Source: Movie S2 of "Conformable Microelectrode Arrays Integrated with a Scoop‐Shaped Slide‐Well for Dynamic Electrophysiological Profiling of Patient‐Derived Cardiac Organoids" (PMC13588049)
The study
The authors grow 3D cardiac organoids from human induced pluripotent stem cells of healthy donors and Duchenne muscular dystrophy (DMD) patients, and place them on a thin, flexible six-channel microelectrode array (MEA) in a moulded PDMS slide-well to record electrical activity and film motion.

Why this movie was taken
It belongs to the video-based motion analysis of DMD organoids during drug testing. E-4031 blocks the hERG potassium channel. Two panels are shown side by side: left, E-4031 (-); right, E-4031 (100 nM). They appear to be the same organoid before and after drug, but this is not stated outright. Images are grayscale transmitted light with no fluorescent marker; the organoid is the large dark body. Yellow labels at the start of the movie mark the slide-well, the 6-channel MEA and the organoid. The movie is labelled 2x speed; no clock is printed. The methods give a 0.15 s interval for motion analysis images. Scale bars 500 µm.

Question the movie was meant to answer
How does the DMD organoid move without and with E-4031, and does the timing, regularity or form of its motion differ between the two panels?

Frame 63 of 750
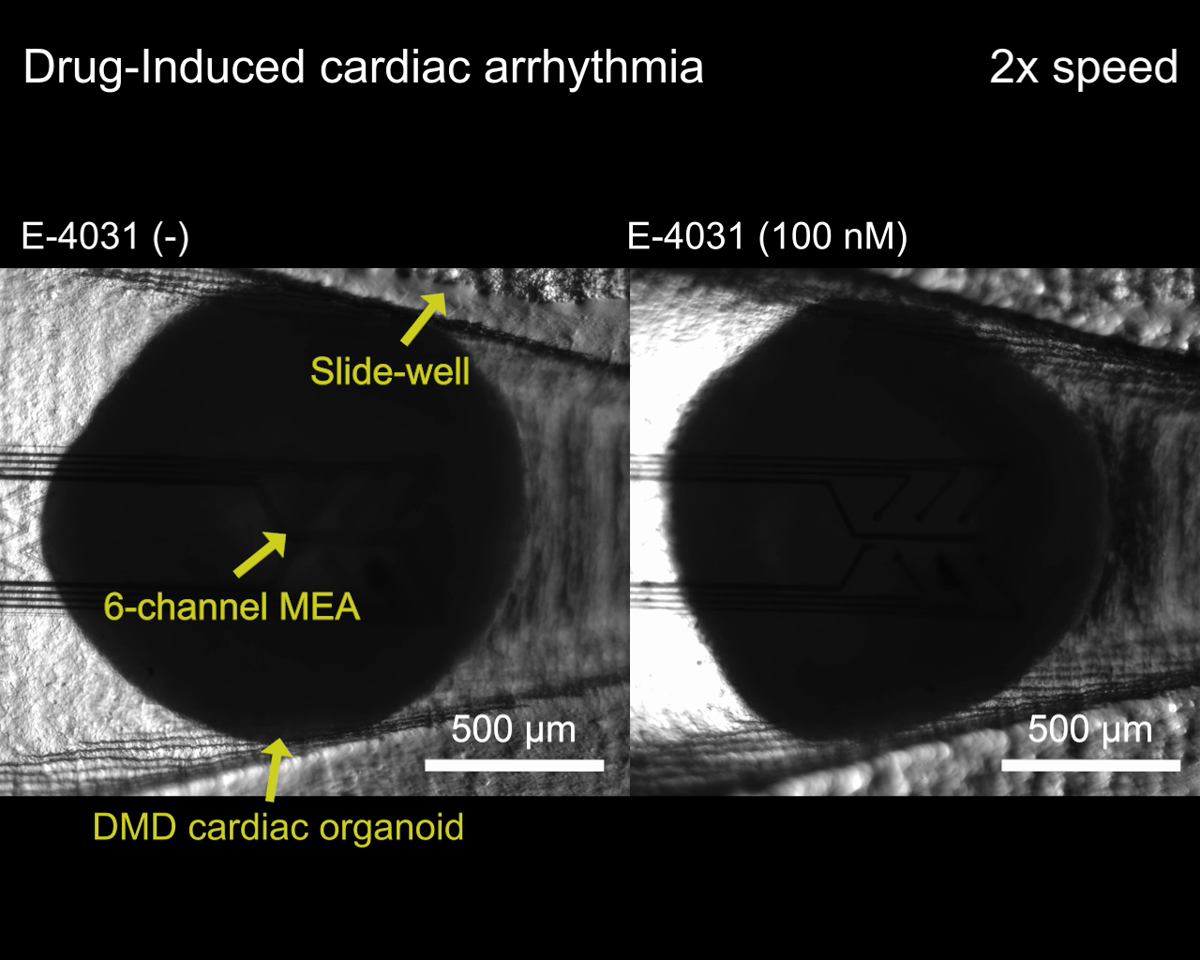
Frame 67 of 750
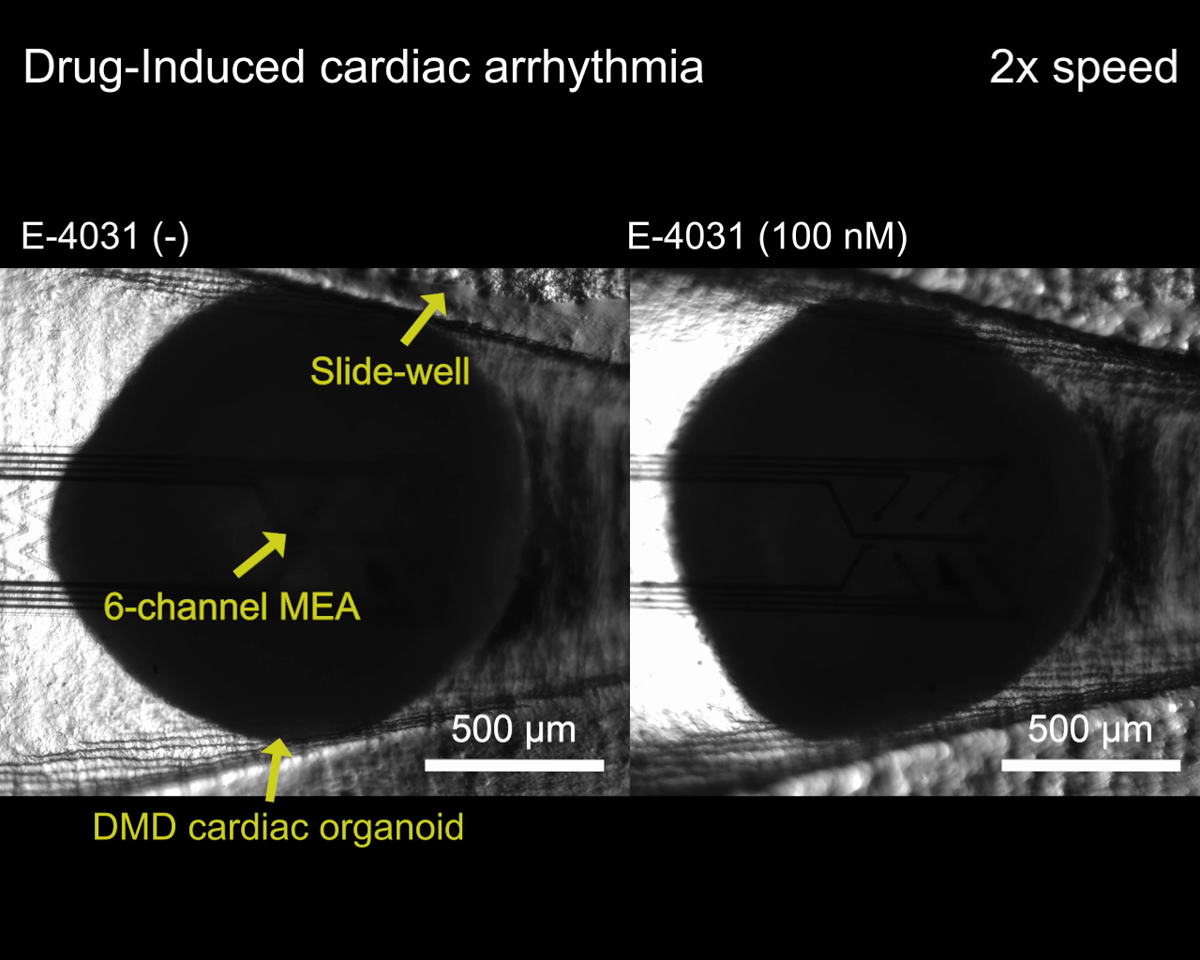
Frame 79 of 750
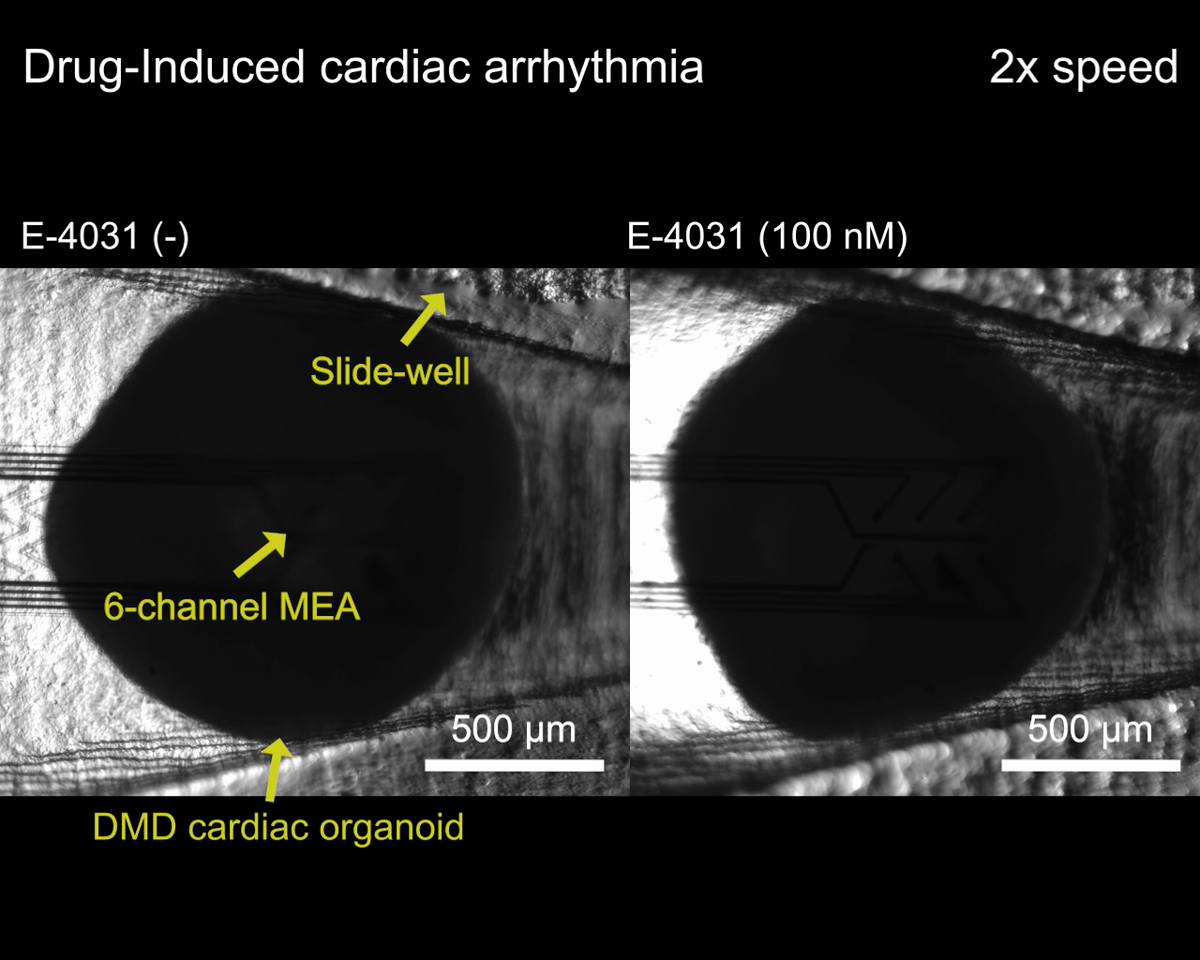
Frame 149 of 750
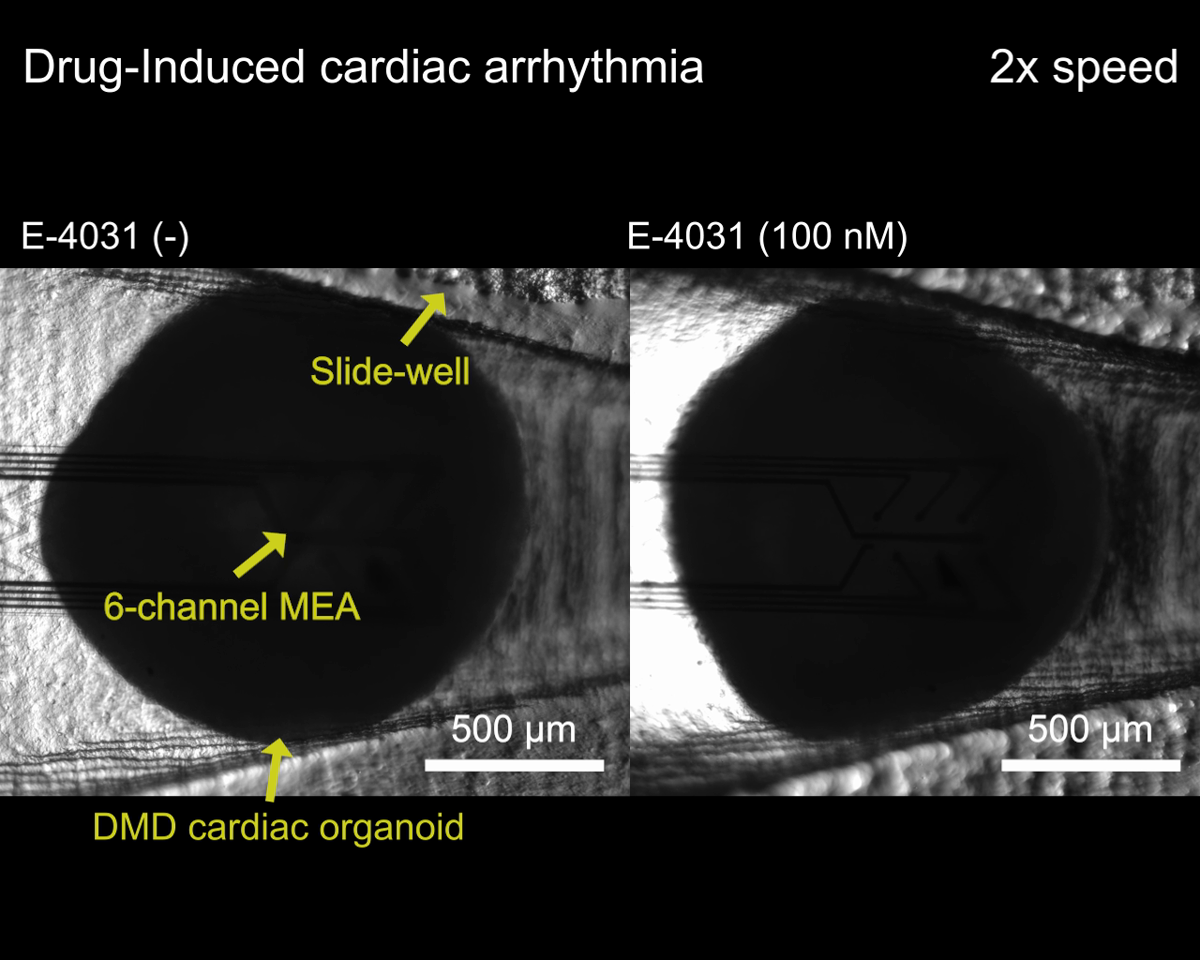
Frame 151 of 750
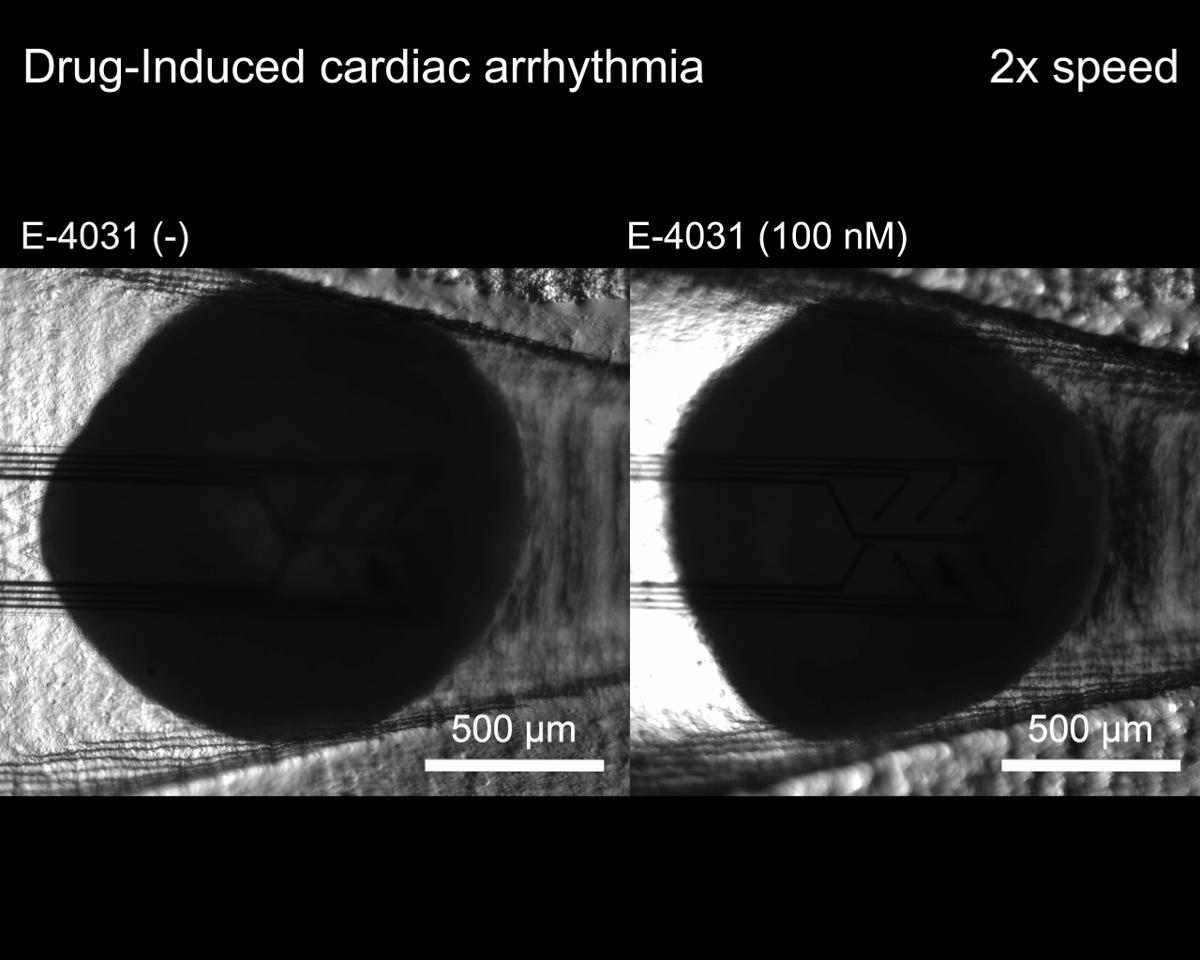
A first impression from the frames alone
Beating is about six times faster under hERG block, and the fast rhythm is steady rather than chaotic. Seen: the untreated tissue starts 4 beats, near frames 64, 282, 472 and 676. The E-4031 tissue starts 23, about 32.6 frames apart (range about 30 to 38). Established: losing IKr usually prolongs repolarisation and often slows spontaneous beating, although depolarisation with faster firing has been reported in human iPSC-cardiomyocyte clusters (cited in the notes). Inference: in this DMD tissue the drug may depolarise a nearly quiescent pacemaker toward threshold or set off repetitive triggered activity. The panel labels are the only evidence that the drug is the cause.

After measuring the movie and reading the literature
Mini-heart beats six times faster with E-4031
In this movie a muscular-dystrophy mini-heart labelled as treated with a potassium-channel blocker beats about six times as often as the untreated one, with smaller but fairly evenly spaced beats; the paper already reports the speed-up but describes the motion as irregular and probably chaotic.

What could not be tested comes first. The claim that E-4031 causes the fast rhythm needs vehicle, washout and proof that both panels show one organoid. The claimed mechanism needs membrane voltage. Neither is available, and no source figure would open.

The observation itself holds, for one movie. The untreated dystrophic organoid contracts 4 times in 750 frames, every 204 frames on average. The one labelled E-4031 contracts 23 times, every 32.5 frames, range 28-36. The ratio is 6.3. Two refocusing episodes move the baseline, not the beats. The untreated tissue has no hidden fast rhythm.

The treated beats belong to one rhythm. All 98 and 93 image blocks with measurable motion follow it, nearly all within 2 frames, although mechanical dragging may contribute. Interval variation is 5-11% depending on segment and method, against 7% untreated from only three intervals. "Steady" is therefore fair; "as steady as untreated" cannot be shown. Beats are about 36% of untreated size and no longer in duration.

The source reports the same acceleration, citing Figure 4i,j and this movie. It adds double peaks and fine irregular fluctuations as signs of a chaotic state. Its Methods state that image subtraction gives a pair of peaks for each contraction and relaxation, and here 4 of 4 untreated beats also give two. Double peaks are therefore not a drug effect. The fluctuation claim is less easily dismissed: the treated panel has more small maxima (76 against 39), but still untreated tissue also has spikes, probably from encoding. The authors' raw images might show more. None of this bears on their electrical recordings.

The best-supported mechanism is inferred. DMD organoids in the source lack detectable KCNJ2 and KCNJ12 transcripts, so IKr may hold the resting potential, and blocking it may depolarise cells toward threshold. Published work gives both signs. E-4031 raised mean rate in depolarising clusters by about a quarter, although depolarisation led to inexcitability in 13 of 21. A hERG toxin raised monolayer frequency 3.5-fold but slowed or stopped single cells. E-4031 slowed healthy organoids by 34%. Regular re-entry or triggered firing remains open.

Identity is also open: same electrode pattern, but different outline, focus, brightness and specks. The only other movie, of fused untreated DMD organoids, is slow too (intervals 220 and 232 frames), which agrees with low firing in DMD cells but does not test the drug.

Verdict: observation confirmed in one pair of panels; cause and mechanism undetermined; main finding already in the source. What remains is a small correction about double peaks and regularity.

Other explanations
1. Triggered activity or re-entry under hERG block, probability 0.23. For: sixfold change; afterdepolarisation-like deflections reported at 10 nM. Against: near-even intervals, one beat form, no pauses or bursts. A stable circuit would also be regular and is not excluded. 
2. Not the drug: handling, medium change, warming, stretch or drift over time, probability 0.16. For: focus, brightness, contour and seating changed; no vehicle or washout found. Against: the other untreated movie is slow too. 
3. Different organoids, probability 0.08. For: outlines differ; dark specks do not keep their place relative to the electrodes. Against: same electrode pattern and dark triangle, which shows the same device design and probably the same device, not the same organoid. 
4. Editing, unequal playback or focus artefact, probability 0.03. For: repeated frames in S1 and one jump in the treated panel at 307-313. Against: no distant duplicates; single-beat durations similar in both panels.

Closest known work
Nearest: the source, PMC13588049 (opened), same movie and same acceleration; left over is only the measured ratio, the even spacing, and the point that double peaks are present without drug. PMC7582727 (opened): hERG toxin BeKm-1, 100 nM, monolayer field potentials 0.2 to 0.7 Hz with tachyarrhythmia; same direction, but different blocker, non-DMD cells and TdP-like waves. PMC3396384 (opened): 5 uM E-4031, hiPSC clusters, 65.8 to 83.0 bpm in those that depolarised (13 of 21); same direction, far smaller. PMC7889062 (opened): 100 nM E-4031, depolarisation, alternans, EADs; model predicts slower cycling. PMC11838751 (opened): 1 uM E-4031 on cardiac organoids, 34% slower; opposite sign. PMC6378185 (opened): DMD iPSC-CMs have a low spontaneous rate; fits the slow baseline, no E-4031 test found.

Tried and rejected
Hidden fast rhythm in untreated tissue: not found, while the same measure finds the treated rhythm. Local or out-of-phase beating in the treated panel: not found beyond a few blocks with odd lags. Alternans: lag-1 correlations of intervals -0.22 and -0.49 and of half-widths -0.12 and -0.33; too few beats to accept or exclude. Afterdepolarisation at frame 309: a skipped relaxation step and one poor-matching frame fit better. Looping: no distant duplicates. Brightness step at 149-151: label removal. Wall control: no movement, but an imposed shift was underestimated, so it is coarse.

